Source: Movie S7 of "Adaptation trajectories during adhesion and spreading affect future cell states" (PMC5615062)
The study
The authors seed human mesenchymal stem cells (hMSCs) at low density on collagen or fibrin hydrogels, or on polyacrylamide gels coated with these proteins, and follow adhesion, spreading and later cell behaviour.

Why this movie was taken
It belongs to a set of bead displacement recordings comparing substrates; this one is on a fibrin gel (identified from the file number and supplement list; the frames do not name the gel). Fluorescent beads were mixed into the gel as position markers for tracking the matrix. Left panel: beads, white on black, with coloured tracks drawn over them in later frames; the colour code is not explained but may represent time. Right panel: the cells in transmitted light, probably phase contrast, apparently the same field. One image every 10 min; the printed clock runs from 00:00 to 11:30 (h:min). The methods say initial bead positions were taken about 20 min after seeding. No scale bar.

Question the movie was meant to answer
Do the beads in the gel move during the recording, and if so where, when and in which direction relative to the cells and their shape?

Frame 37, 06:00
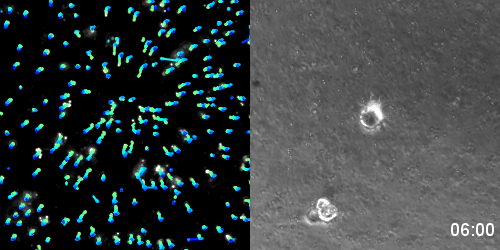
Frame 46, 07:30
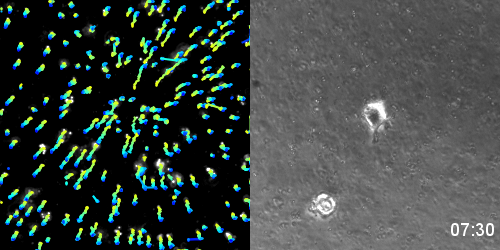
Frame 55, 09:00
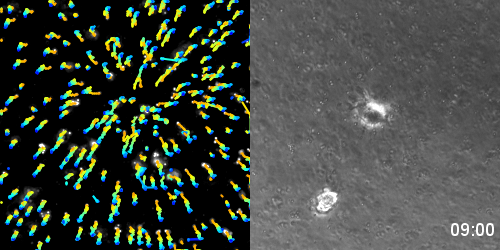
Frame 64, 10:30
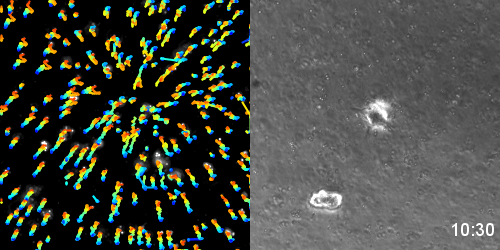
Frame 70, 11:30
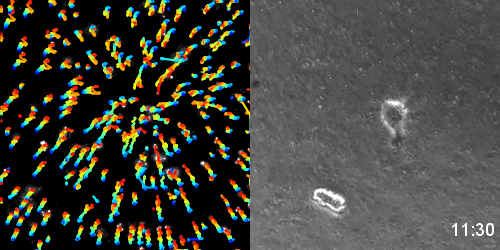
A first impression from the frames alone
Gel on one axis springs back while gel on the other keeps its displacement. Seen: in the 09:20-09:50 release, gel above left loses roughly two thirds of its inward displacement. Gel above right, to the left and below left largely keeps what it gained earlier, even after its own fringe collapsed at 07:50. Established: cell forces can remodel fibrin irreversibly within about an hour. Inference: the axis loaded for longer (about 04:00-07:30) may have been set by plastic fibre rearrangement, while the briefly loaded axis (under an hour) stayed elastic. The gel would then hold a directional record of earlier pulling. Continued tension on the first axis is the main alternative.

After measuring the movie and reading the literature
Fibrin springs back unevenly around a pulling cell
When one stem cell lets go on one side, much of the fibrin there springs back while most other sides keep their displacement, but because the cell was never fully relaxed the movie cannot tell whether those sides are permanently set or still being pulled.

The decisive test, relaxing the cell completely, was not done, so permanent set cannot be separated from continuing tension. Everything here concerns one cell.

A mesenchymal stem cell on fibrin pulls beads inward from about 4 h. The first reader saw gel above left spring back late while gel elsewhere stayed displaced, and proposed that longer loading had set the fibrin. I rebuilt bead paths from the painted tracks and separately followed gel texture in the phase panel.

The contrast is seen. Between 09:10 and 10:00, 6 of 11 upper-left beads lost more than 40% of their inward displacement, against 6 of 64 beads in all other directions. The upper-left median fell by 57-59% under three drift corrections and texture fell by 75%. Five of the 11 upper-left beads did not lose 40%, and texture shows some relaxation everywhere. The rise and fall match the growth and retraction of a cell fringe there.

The statement that upper-right gel kept its earlier gain is only partly right. When its own fringe collapsed it lost 49% by texture and 44% by sector median, but the bead-by-bead median loss was 28%, with 4 of 11 beads losing over 40%, and these tracks were updated sparsely. It was then pulled again, reaching 15.5 px at the end, so it was never shown unloaded. Measured against the level before each pull, texture recovery was 82% upper right and 86% upper left; the bead intervals are too wide to decide.

Against my preferred reading, retention does rise with loading time: rho 0.56 over 75 beads, 0.45 without the upper-left beads, and also within three of eight directions. Lower-left gel hardly recoiled at 07:50 (1 of 14 beads lost over 40%). Both fit plastic set. Both also fit a slowly built background that the cell still holds under tension, with a reversible pulse on top. I favour the second, because the upper-right side visibly recoiled and was re-pulled, and because retention does not depend on peak displacement. That cause is inferred, not tested.

No other movie opened tests this. The paper plots fields, magnitudes and onset times, and mentions possible remodelling, but not recoil. Irreversible, time-dependent remodelling with force removed is already known (PMC6472805; PMC5635002). What remains is one untested within-cell comparison of directions.

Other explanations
1. Plastic set in the longer-loaded directions (about 20% as main cause). For: retention rises with time spent above half-peak, by beads (rho 0.56, n=75; 0.45 without NW, n=64; within NW 0.75, W 0.97, SW 0.66) and by texture windows (0.74). The reader's refutation (no dependence on loading history) is therefore not met. It also does not prove set: a background held by tension plus a reversible pulse gives the same correlation, the time measure is scaled to each bead's own peak, and stalled tracks inflate it. Against: no dependence on peak displacement (rho 0.11, p=0.35); NE texture recoil as full as NW; NE re-pulled. For beads loaded 100 min or less, NW kept 39% (n=9) and others 68% (n=12), p=0.13: not significant, so it decides nothing.
2. Slow viscoelastic recovery (about 8%). For: SW recoils little. Against: NW and NE recoil within an hour.
3. Drift, paint or stalled-track artefact for the NW contrast (about 5%). For: stage jumps, sparse NE updates. Against: three drift corrections and the paint-free phase panel agree.
4. Second cell holding SW gel: possible contributor there only (a check maps); not tested.

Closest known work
Nearest, opened: PMC6472805. Same: cells remodel fibrin and collagen irreversibly, substantially within 1 h; the model gives less recovery with larger force or longer creep. Differs: true force-free state by lysis, 3D, endothelial and cancer cells. Left as new: only a within-cell comparison of directions with different loading histories, without a force-free test.
PMC5635002 (opened). Same: permanence grows with maturation time; directional compliance. Differs: collagen, cell pairs, cytochalasin D.
PMC6946139 (opened). Same: matrix displacement follows protrusion and retraction. Differs: collagen, sprouts.
PMC6414652 (not opened, abstract). Same: recoil after adhesion failure. Differs: synthetic fibres, migration.

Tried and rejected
Reading displacement off the final cumulative paint: it hides where a bead is now. First bead tracker: lost many NE beads, loosened; it still updates NE sparsely and shows a false plateau in frames 31-38. Long-lag texture matching: displacements far below the painted paths, not used. My earlier use of below-right gel as a counterexample to loading time: withdrawn, since bead by bead it fits the trend (105 min, 74% kept) and the matched comparison is not significant. Loading-time correlation as proof of set: rejected as confounded. Texture correlation dips at step 47-48 (0.78), but the NE fall spans frames 45-51.

